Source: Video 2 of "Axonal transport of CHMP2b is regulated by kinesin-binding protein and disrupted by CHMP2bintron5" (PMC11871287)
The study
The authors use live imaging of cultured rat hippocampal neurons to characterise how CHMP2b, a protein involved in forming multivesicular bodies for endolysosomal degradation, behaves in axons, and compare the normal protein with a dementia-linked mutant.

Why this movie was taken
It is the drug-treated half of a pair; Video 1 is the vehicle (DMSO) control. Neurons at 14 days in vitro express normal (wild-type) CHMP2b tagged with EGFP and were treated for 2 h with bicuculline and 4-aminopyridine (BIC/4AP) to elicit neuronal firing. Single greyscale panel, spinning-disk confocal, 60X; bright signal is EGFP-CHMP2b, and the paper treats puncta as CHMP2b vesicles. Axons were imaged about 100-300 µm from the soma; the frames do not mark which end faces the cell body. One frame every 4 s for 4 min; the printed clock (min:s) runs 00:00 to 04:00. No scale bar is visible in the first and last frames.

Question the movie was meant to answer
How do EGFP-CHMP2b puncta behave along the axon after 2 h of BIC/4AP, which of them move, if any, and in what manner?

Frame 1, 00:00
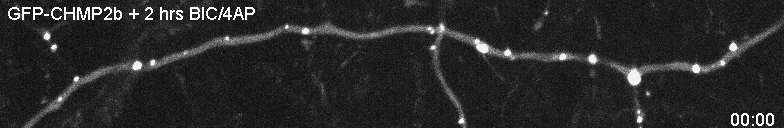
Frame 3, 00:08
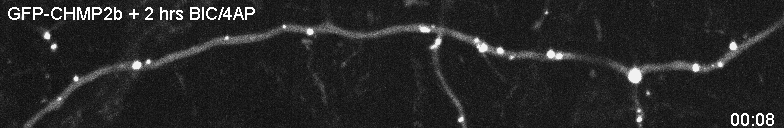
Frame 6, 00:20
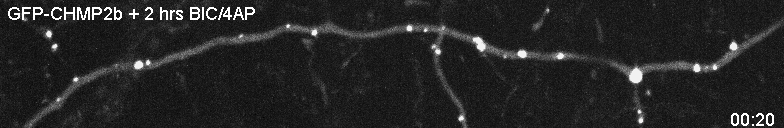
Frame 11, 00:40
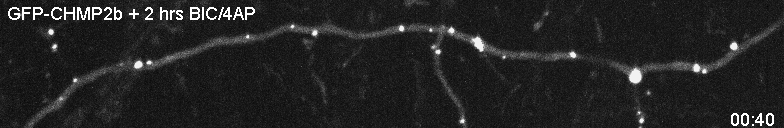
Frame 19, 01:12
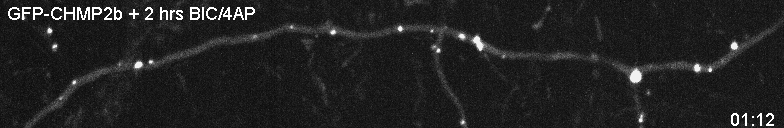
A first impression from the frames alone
One small vesicle probably makes a serial tour, stopping beside each CHMP2b body on its route. Seen: linking the separate notes, the small vesicle passed by the early runner creeps to the largest body and stalls there (about 01:40-02:04). A similar vesicle emerges beyond it, stalls beside the next parked vesicle (about 02:24-03:00), passes it, then stops again at the following vesicle from about 03:12. All three long stops lie next to another CHMP2b structure, with faster movement between. Inference: stops may be contact-dependent, by tethering or brief membrane exchange, so a carrier could sample resident endosomes one after another. Stops could instead mark boutons where both vesicles pause. Identity across the largest body's glare is probable, not certain.

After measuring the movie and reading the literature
Small axon vesicle pauses, but not just at neighbours
A small CHMP2b vesicle moves in stop-and-go fashion past several parked vesicles, but in six tracks from two movies only 6 of 16 pauses fell beside a parked vesicle, no more than chance, so serial visiting is not shown.

The proposal was that one small CHMP2b vesicle stops beside each larger CHMP2b body on its route, perhaps to touch or exchange membrane. What would settle the cause - a synaptic marker, photoconversion, labels for other organelles - is not in these movies, so mechanism is untested. What could be tested, where pauses fall, came out against the claim.

What is seen: a vesicle runs up to the largest body, is lost in its glare for four frames, and a punctum of matching brightness leaves the far side. It runs on at about 0.33 um/s, rests 28 s about 1.2-1.6 um short of the next parked vesicle, passes it, then jostles with another small vesicle. The authors' kymograph in Figure 2B shows the same track, moving toward the cell body.

Of the three claimed stops, one is a clear dwell beside a parked vesicle. The stall at the largest body is not shown: crossing it took no longer than comparable stretches before it, though a short stop in the glare is possible. The last stop is beside a vesicle that was itself drifting. The account also left out 52 s of slow creep away from any resident body; this was creep, less complete than the 28 s stop. A following vesicle stood still on bare shaft for at least 20 s.

Across six tracks in two axons, this one and the untreated control, 6 of 16 dwells lay within 12 px of a resident, against 8.3 expected by chance. Changing the dwell rule, cut-off and distance measure over 33 settings never gave an excess. Evidence the other way is thin but real: one of the focal vesicle's two strict dwells is beside a neighbour, its mean speed is slightly lower near residents, and at a loose 18 px cut-off 13 of 16 dwells count as near, against 12.1 expected. Power is low: 12 of 16 would have been needed, so a modest slowing by neighbours is not excluded. The mutant movies were viewed but not quantified.

The carrier's brightness does not change across its clear encounter, though clipping makes this weak. The simplest reading is ordinary run-and-pause retrograde transport in a crowded axon. Stops of similar carriers at boutons (PMC6884526) and obstruction by stationary cargo (PMC6823667) are in print. Nothing established here is new.

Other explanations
1) Physical slowing at stationary organelles (about 14%). FOR: 1 firm 28 s stop beside 697; precedent in print. AGAINST: no enrichment in 16 dwells (20, 38). A weak effect is not excluded.
2) Shaft sites that hold vesicles - bouton, swelling, microtubule end (about 12%). FOR: focal creep at x 558-575, a brighter stretch of shaft (35); published amphisome stops at boutons. AGAINST: the follower crossed that stretch in about 12 s and rested at 544 (15). Untested: no synaptic marker.
3) Contact-dependent tethering or exchange, the serial tour (about 4%). FOR: the 697 stop and the pairing near x 722. AGAINST: 6 of 16 overall; centres 9-12 px apart during the stop; no carrier brightness change, though clipping weakens that and unlabelled exchange is untestable.
4) Artefact of tracking or imaging: glare hides frames 29-32, and bleaching is clear (1). Fading of both vesicles at x 580-610, where the shaft dims too, is probably a focus dip (35). The tracks themselves are real (10).

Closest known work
PMC6884526 (opened, 31) is the nearest opened: TrkB/LC3/Rab7-positive amphisomes move retrogradely in axons and stop preferentially at single active boutons, with longer dwells after chemical LTP. Same: run-and-stop retrograde late-endosomal carriers. Differs: stops tied to a synaptic marker, not to other carriers.
PMC6823667 (review, opened, 36): says stationary cargo can impede moving cargo (Sood 2018) and cites Che 2016, 'Cargos slow down when crossing stationary organelles', the nearest form of this claim. Che 2016 (PMC4695265) could not be opened (37), so only its title and the review's citation are known to me.
PMC9152131 (opened in passages, 32): Hrs transport with similar directional classes; no encounter analysis in those passages.
PMC7873188 (abstract only, 17): vesicles pause at microtubule ends.
Left as new: nothing established; only the CHMP2b identity of carrier and resident in one adjacent 28 s stop.

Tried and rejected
Dwell enrichment near residents: none over 33 settings (20, 38); the detector does find the dwells visible by eye at x 686 and 543, but had low power. Emergence from the side branch: no punctum seen entering (2). Cargo loss at x 580-610: not favoured, both vesicles dim and recover at the same dim shaft (35). Brightness of resident 697: declines without a clear step, but saturated and the box includes the carrier, so inconclusive (15). Hidden vesicle as a bulge in the largest body: not locatable (11). Moving partners as pause sites, and V3-V5 tracks: not quantified. My first report said V3 was evidence by eye; I now treat it as untested.

